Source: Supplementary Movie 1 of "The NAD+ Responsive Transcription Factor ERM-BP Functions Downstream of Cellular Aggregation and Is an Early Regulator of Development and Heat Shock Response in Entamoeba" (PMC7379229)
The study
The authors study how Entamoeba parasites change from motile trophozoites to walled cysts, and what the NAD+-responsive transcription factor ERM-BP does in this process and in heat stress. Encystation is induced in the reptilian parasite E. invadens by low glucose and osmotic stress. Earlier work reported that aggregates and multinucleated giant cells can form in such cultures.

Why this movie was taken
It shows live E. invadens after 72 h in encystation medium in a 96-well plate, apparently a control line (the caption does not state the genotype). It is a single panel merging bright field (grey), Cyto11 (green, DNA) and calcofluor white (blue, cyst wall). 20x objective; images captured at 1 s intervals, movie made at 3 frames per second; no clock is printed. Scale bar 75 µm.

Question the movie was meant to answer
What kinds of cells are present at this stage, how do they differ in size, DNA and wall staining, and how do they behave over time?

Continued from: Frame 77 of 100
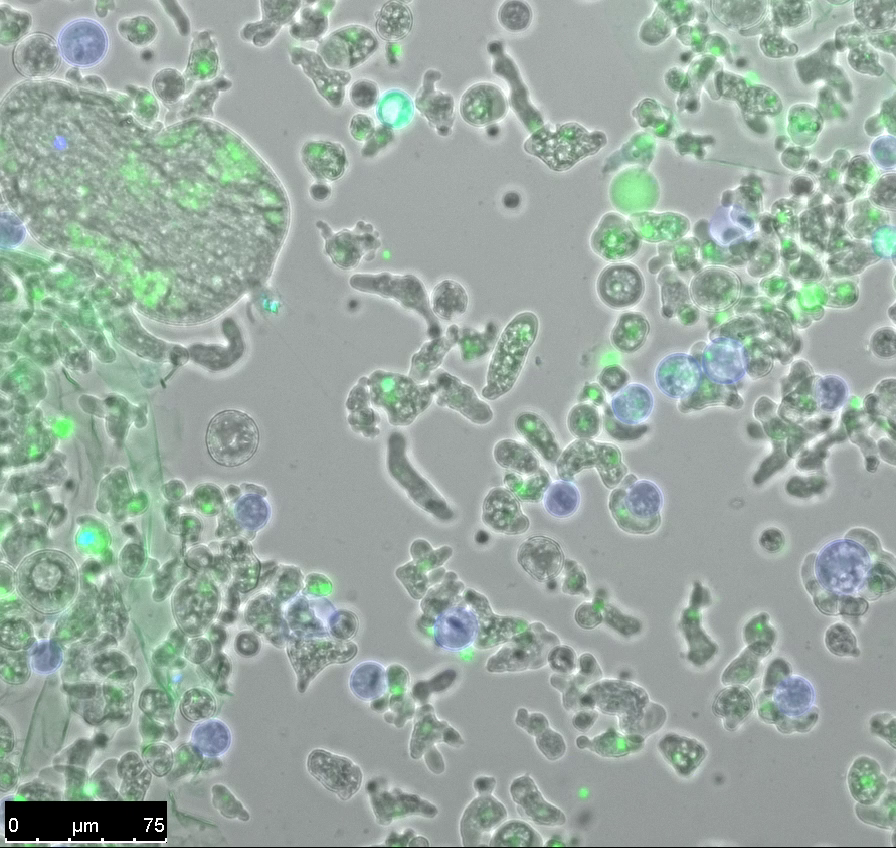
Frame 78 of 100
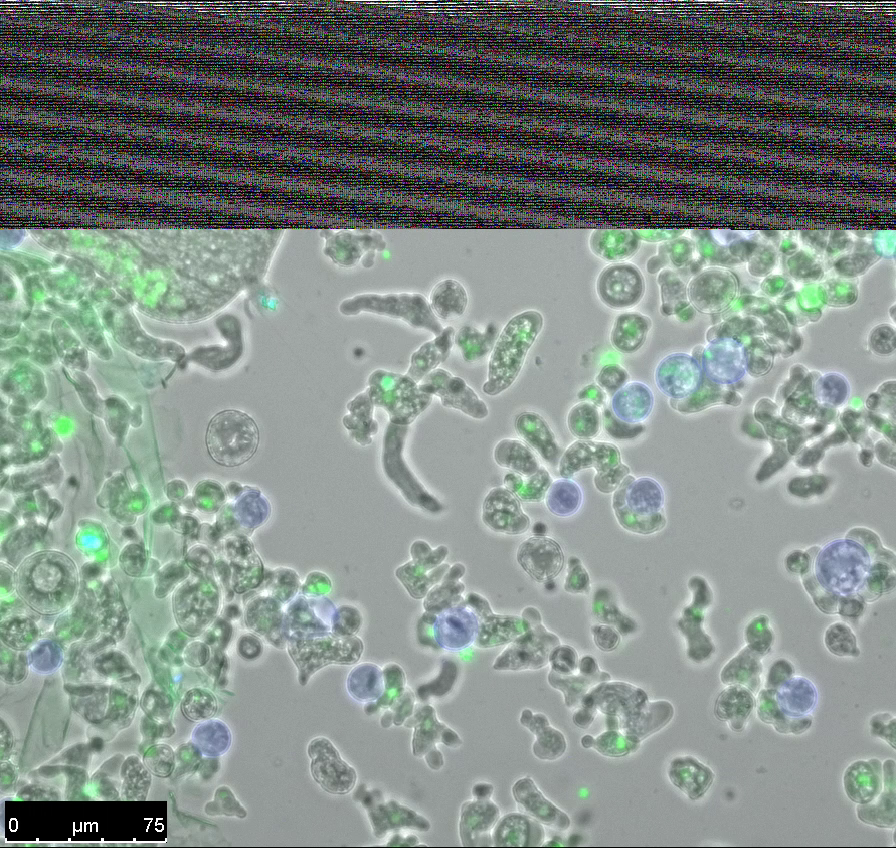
The small amoebae account for most of the activity that can be seen in this one-second step, and their fast remodelling confirms that many cells still behave like trophozoites beside finished cysts. The upper quarter of the image is unreadable because of a recording fault, so the giant cell's front and bulging shoulder cannot be followed, and their absence is not a biological event.

The giant's remaining lower rear moves only about 1–2 µm, with the bright particle still attached, so there is no large rear withdrawal. Nearby, slender unwalled cells bend and swing while still touching their neighbours, and an amoeba under a pair of cysts smooths its lobed edge. Actomyosin contraction and local cortical yielding probably drive these changes too.

Those two cysts and the walled cell next to them stay round and nearly still despite the amoeba moving against them. This again fits a stiff wall and no motility of their own.

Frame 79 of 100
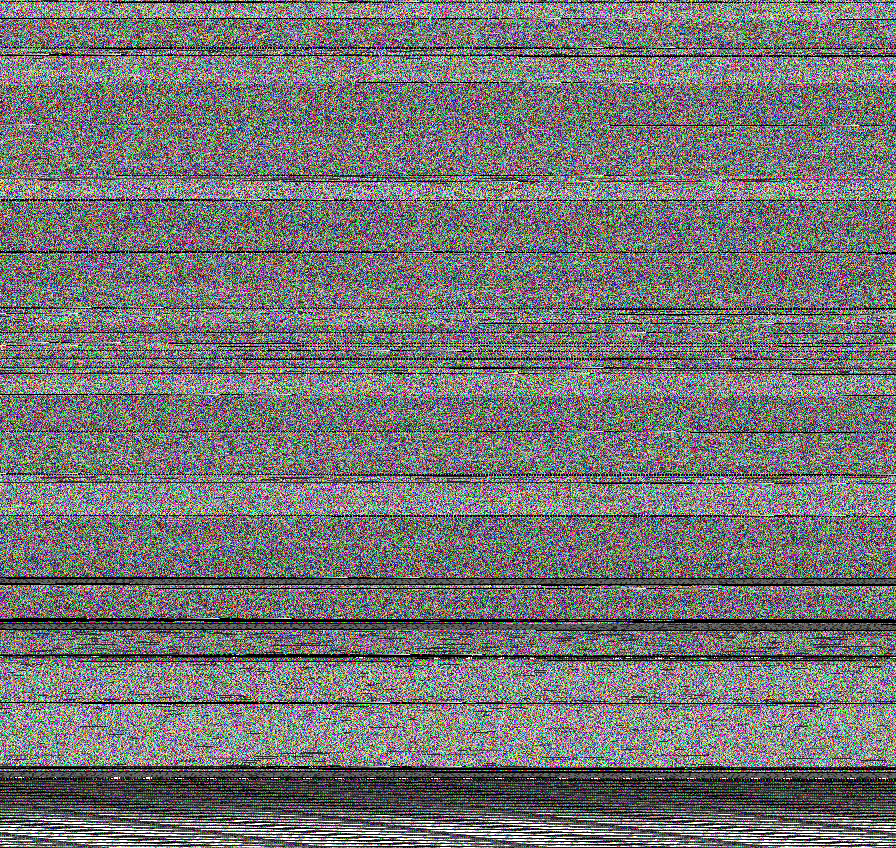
The cells' behaviour cannot be read over this second: the recording fault that hid part of the previous frame now covers the whole field, and no giant cell, small amoeba, cyst or DNA-stained sheet can be recognised. The loss of every cell outline and of the Cyto11 and calcofluor signals together is a file error, so it says nothing about lysis, detachment, wall loss or DNA release.

The last readable evidence therefore stands: a giant cell with its rear nearly still and its particle attached, unwalled amoebae bending and crawling, and walled cysts staying round among them. The giant cell has made bulges of 10–20 µm within a single second, so it could have fired another burst unseen. Any later change in its shape or position should not be assigned to this moment, and a steady advance should not be assumed across the gap.

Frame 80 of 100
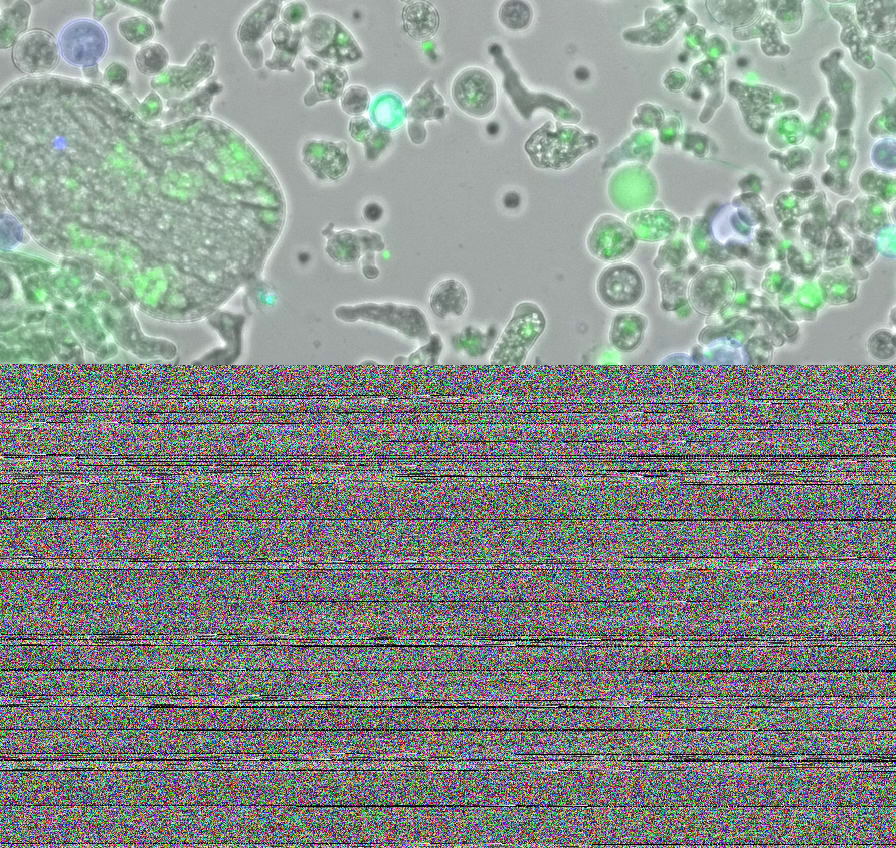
The giant cell came through the unreadable second intact, with a continuous outline, separate Cyto11 patches, a notch in its upper margin and the bright particle still beside its pointed tail. Its granules remain aligned, and the part of the forward lobe in view holds little Cyto11 compared with the rear body, so the DNA-rich patches probably still lag behind. No burst can be timed across the gap, and the lower half of the field is still lost to the file fault.

The readable neighbours are also unlysed. Slender and lobed unwalled amoebae persist beside round cysts, and the open calcofluor shell holds amoeba cytoplasm along one side, with the rest still pale.

Cyto11 is not equally confined in all cells: one smooth, round, unwalled cell about 20 µm across is stained evenly throughout, whereas most amoebae show discrete patches. Its signal has climbed steadily and nearly doubled since the movie began, with no change in size, while another very bright cell stayed level. It is probably dying, taking up dye through a leaky membrane into dispersed nucleic acid, so its round shape need not mean early encystation.

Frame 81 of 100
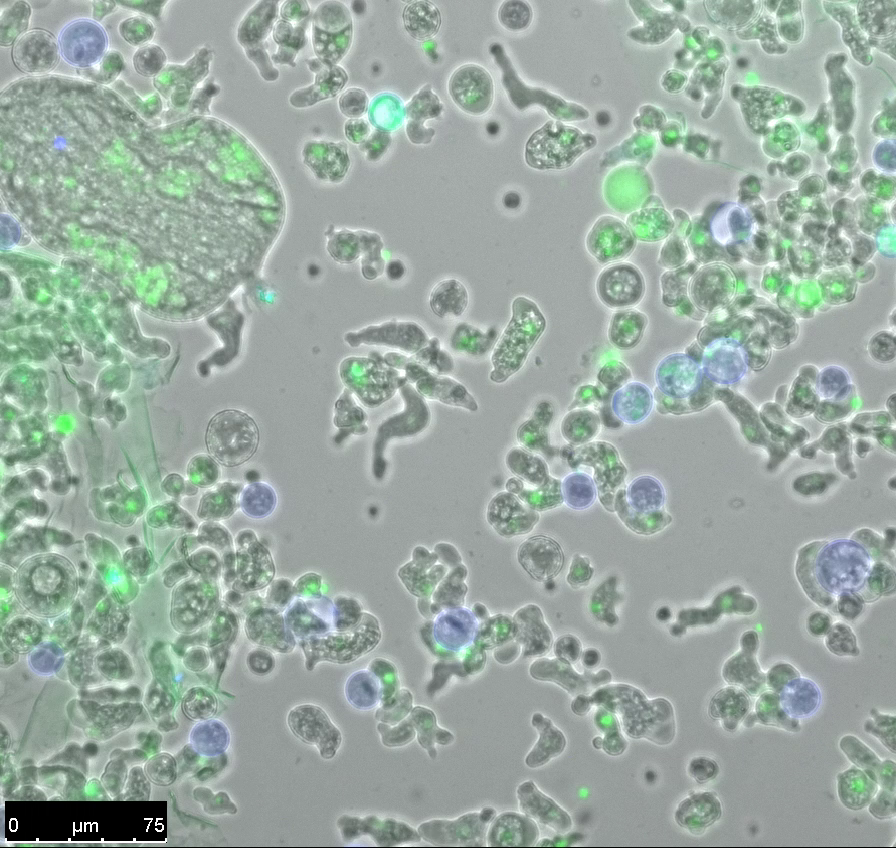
The giant cell is in one of its pauses: over this second its visible outline, upper notch and large Cyto11 patches barely move, and its particle stays beside the tail. Granules remain aligned although the boundary is still, again showing that alignment alone does not mark a surge. The small amoebae are not paused with it. Above the giant's rear, one pushes a lobe sideways and another curls, so each cell probably runs its own contractile cycle. The evenly Cyto11-stained round cell shifts only 2–3 µm without changing shape, consistent with a dying cell.

The lower field is readable again, without evidence of mass lysis, though nothing there can be timed across the gap. The DNA-stained sheet keeps its folds and fibres among the amoebae. Cysts remain round, and one reaches about 28 µm, slightly beyond my earlier range. The second open calcofluor shell there, seen near the start over a granular cell, now contains a Cyto11-positive body with angular edges beside pale space. Open walls that admit amoebae therefore occur more than once in this field. Several large round cells with crisp outlines still lack calcofluor.

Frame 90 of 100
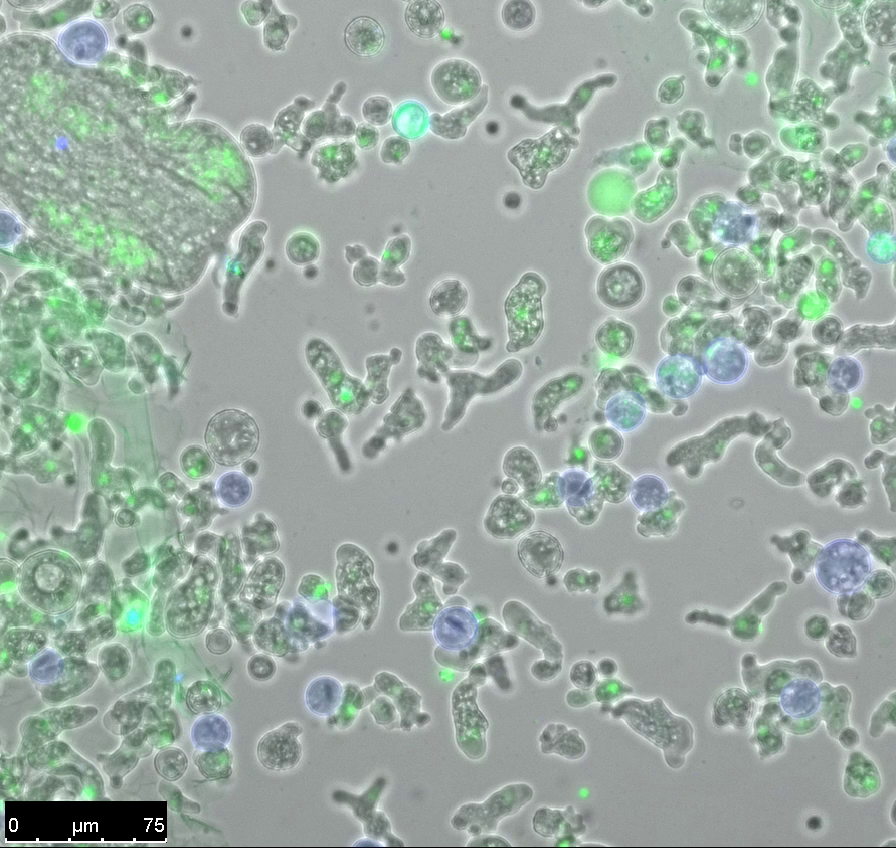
The giant cell moves again, swelling forward quickly while its rear shortens slowly. Its upper margin pushes out roughly 12 µm within the first 2 s, then creeps several µm further. The rear draws in about 13 µm, mostly over 4–6 s, then stalls. The lower Cyto11 patch is carried some 20 µm with it, fitting slow rear contraction that feeds a fast bulge. The calcofluor speck under the body stays put, so it is probably stuck to the substrate.

A slender amoeba at the tail stretches along the giant's rear and comes to overlap the trailing particle. The particle had followed the giant before this contact, so the tether still belongs to the giant.

The open shell in the cluster is nearly refilled. Granular, Cyto11-positive cytoplasm spreads from one side until it takes the shell's round shape, and the pale gap closes. A cell inside a round calcofluor outline can thus be a visiting amoeba, indistinguishable for the moment from an encysted one.

The central clump of small amoebae loosens into separate, sometimes branched cells, so such contacts are reversible. The amoeba wrapped around the largest cyst pulls back, leaving it round and in place. A round, Cyto11-stained cell sweeps past the giant's rear within about a second, probably drifting; its briefly offset stain reflects sequential channel capture.

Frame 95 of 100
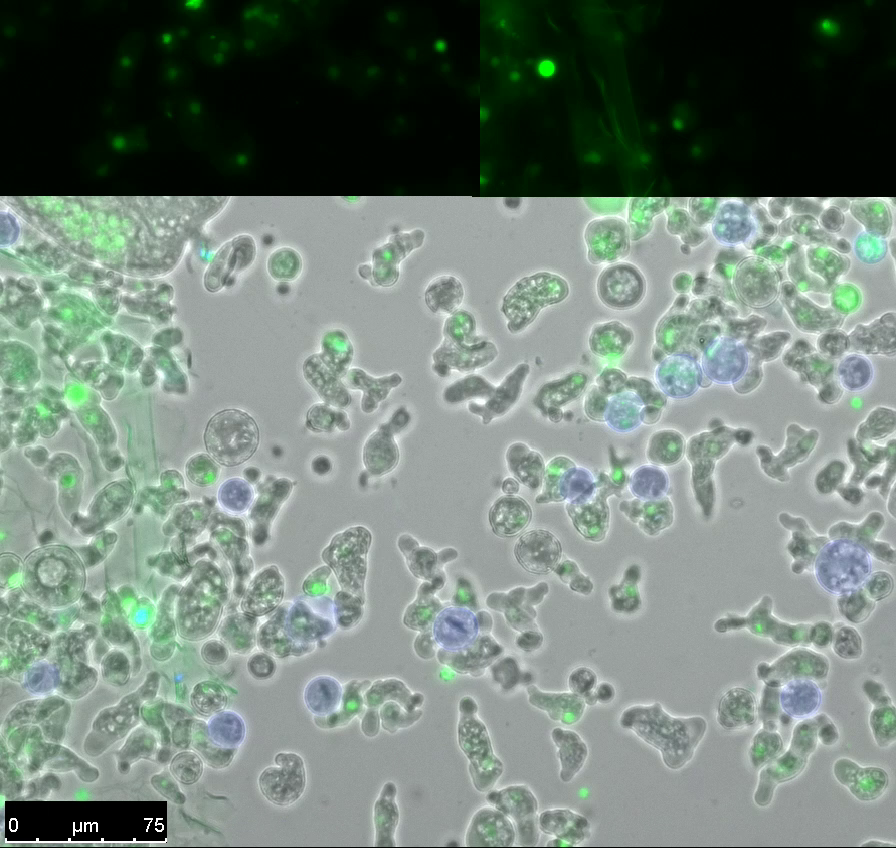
The giant cell continues its rear contraction, much of it in one pulse during the first second, when the rear margin and the Cyto11 patches shift forward together; the rest is slow. Its lower margin draws in roughly 5–6 µm and its large Cyto11 patch stays compact, but a file fault hides its front at the end, so net travel is unknown. The trailing particle follows the tail about 14 µm, while the slender amoeba shortens, curls and is left beside it, confirming that the particle is tethered to the giant.

A small amoeba streams in the same way: within about 1 s its bright Cyto11 patch moves some 16 µm into a new, necked lobe. Contraction probably drives this flow too, so bursts do not require giant size.

One unwalled, nearly round amoeba lengthens, then folds into a notched shape, while another becomes smoothly round. Rounding can thus be brief and reversible without a wall. The cysts keep their outlines, even one shifted about 7 µm, probably by neighbours.

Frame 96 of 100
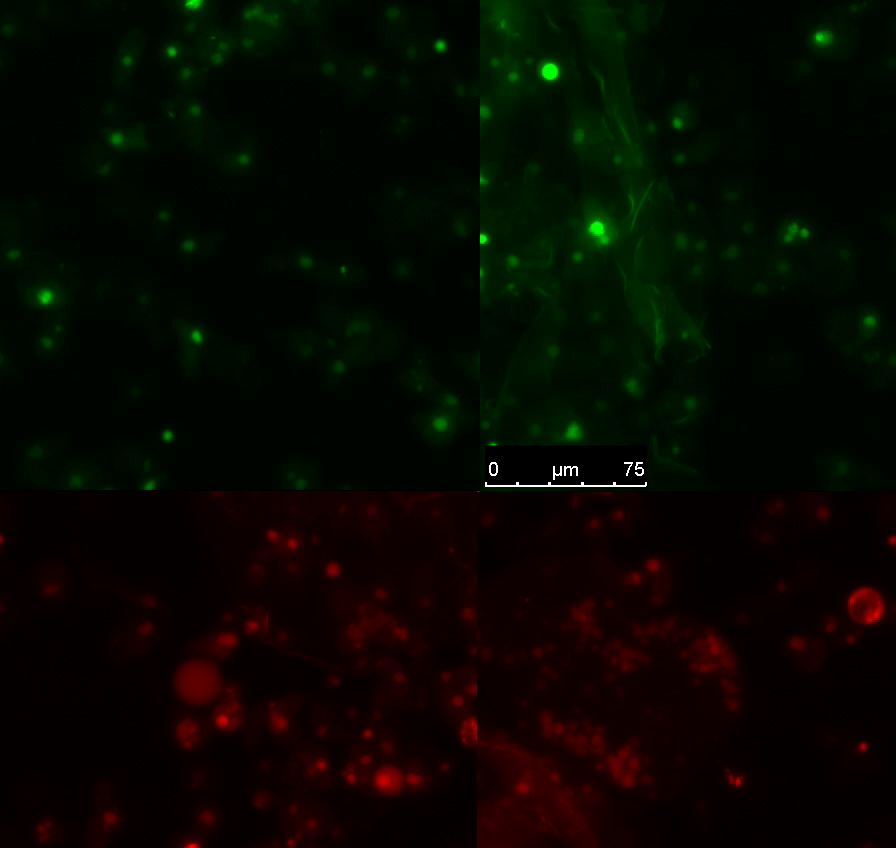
No movement can be assigned to the cells over this second: the file fault now spans the field and shows Cyto11 signal alone, split and displaced. The pattern matches the cells' positions about 12–13 s earlier, so it is a replay and not the present state. The missing bright-field outlines and cyst walls are not evidence of lysis, detachment or wall loss.

The replayed signal still shows how Cyto11 is distributed without the bright-field overlay. Many small amoebae carry one compact spot, roughly 4–6 µm across, some within a faint halo, as expected of a nucleus in weakly stained cytoplasm. The DNA-stained sheet appears as a creased, fibrous film, again unlike a cell body. The giant cell's large patches break up into clusters of small rounded bodies along its rear and lower margin, with more scattered through its cytoplasm: some 60–70 can be separated in the part in view, each about 4–5 µm across. Many overlap and only one focal plane is seen, so this is a minimum. The uniform, nucleus-like size favours a multinucleated cell over ingested material, though Cyto11 alone cannot prove it.

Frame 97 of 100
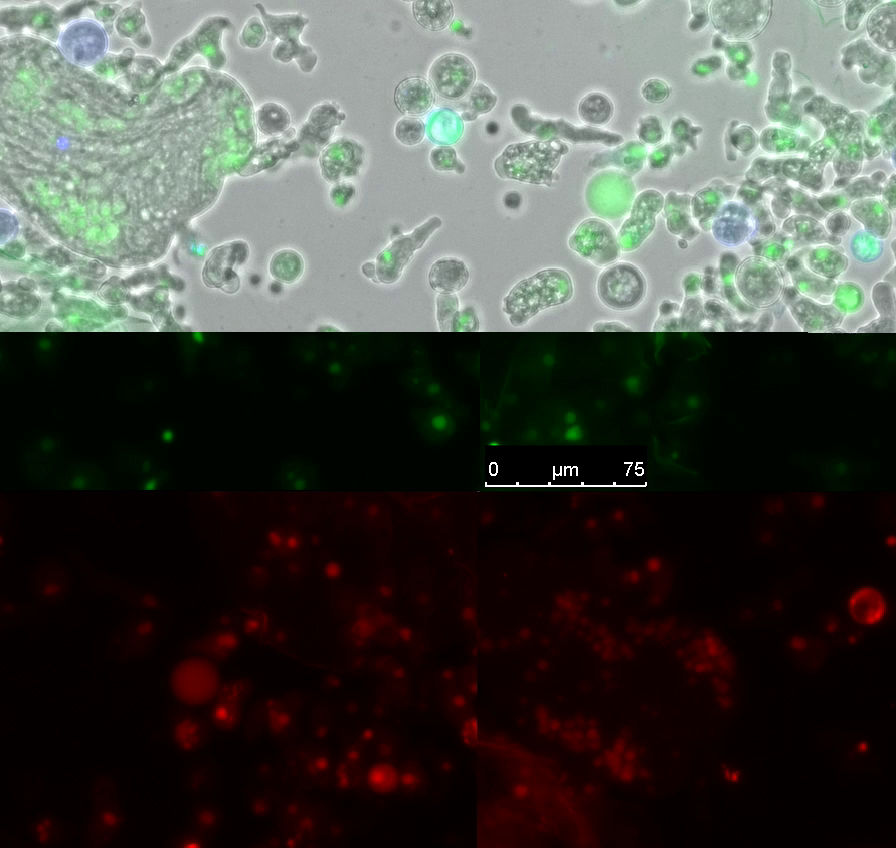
The giant cell reappears intact after the unreadable second, and its large Cyto11 patches again resolve into many rounded bodies about 4–5 µm across, close to the size of the single bright spot in many small amoebae. They keep the grouping along the rear and lower margin seen some 13 s earlier in the replayed signal, so the clusters hold together while the cell moves. This favours clustered nuclei in one multinucleated cell; giant cells in 48–72 h encystation cultures are known to hold many small nuclei (PMC6079502). Ingested DNA is not excluded. Granules still run in curved rows, and the stained particle stays beside the pointed tail, separate from the curled amoeba. No surge can be timed across the gap, and the lower field remains lost.

Walled cells also differ in Cyto11: two round cysts are nearly unstained, while another, beside round unwalled cells, stains strongly. In other work, encysting cells take up less of a DNA dye even before a wall is made (PMC9429911), so the membrane as well as the wall probably limits entry, and the bright cyst may be leaky or dying. The evenly stained unwalled cell persists, still without calcofluor.

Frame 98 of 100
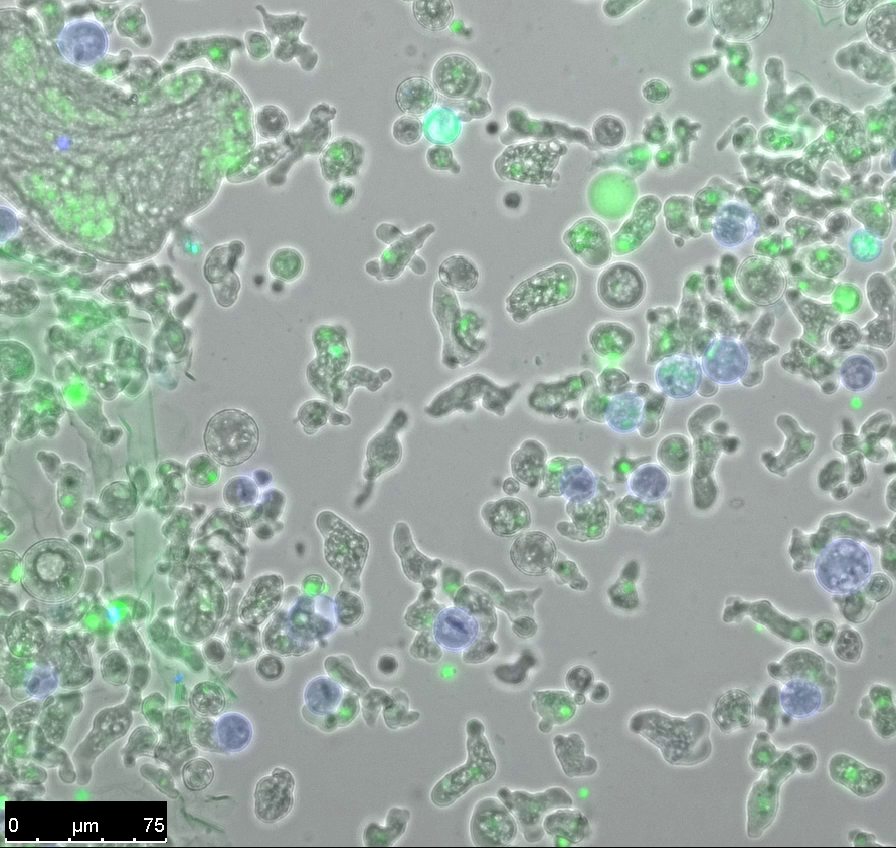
The small amoebae act while the giant cell is nearly at rest, which again shows that each cell runs its own contractile cycle. A tapered amoeba well behind the giant's rear becomes branched within this second, pushing out two or three lobes up to about 10 µm long. One touching the giant drives a lobe more than 10 µm into open space, and the curled amoeba near the tail unfolds by about 6 µm. Several lobes on one cell suggest that the cortex can yield at several sites almost together, before one front dominates.

The giant's lower margin draws in only about 2 µm. The small bodies in its lower Cyto11 patch stay grouped, so the patch is carried as a unit, consistent with clustered nuclei.

The readable lower field shows round cysts, the second open shell and the DNA-stained sheet still present, without mass lysis. Large, sharply outlined round cells still lack calcofluor; they may be unwalled, swollen or arrested cells.

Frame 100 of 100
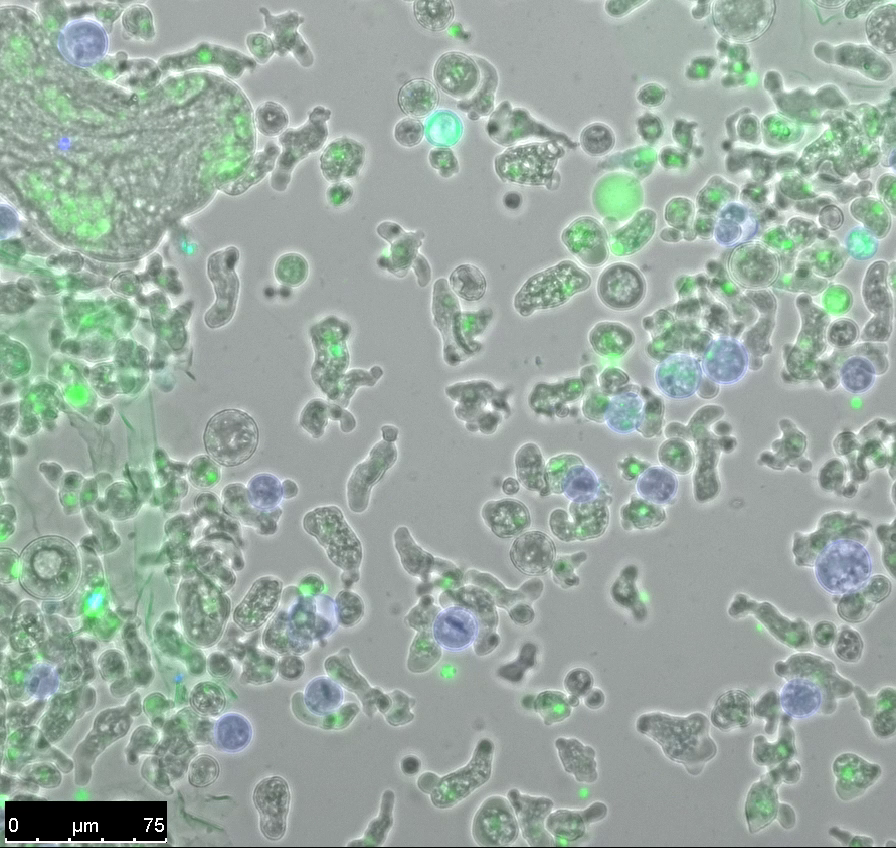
The small amoebae redistribute their cytoplasm while the giant cell pauses, its outline and grouped Cyto11 bodies almost still. A spindle-shaped amoeba draws in its thin tail within 1 s, shortening from about 45 to 30 µm, then refills into a blunt, 40 µm body. An arched neighbour shortens by about a third and becomes knobbly. The branched cell loses one lobe while extending another, so no single front dominates yet. Contraction in one region probably feeds expansion elsewhere.

Among crowded amoebae, a cyst shifts about 10 µm, mostly in the first second, and stays round. Its earlier split appearance was probably motion between channel captures. The open shell differs: its contents have rounded into two bodies with a pale gap beside them, so its occupants are still moving inside the wall. A particle carrying both stains moves about 10 µm each second but changes direction, probably carried by an amoeba.

The movie ends with motile trophozoite-like cells, passive cysts, open shells that amoebae visit, round unwalled cells and one giant cell. No fusion or division was seen, so the origin of this giant remains open.

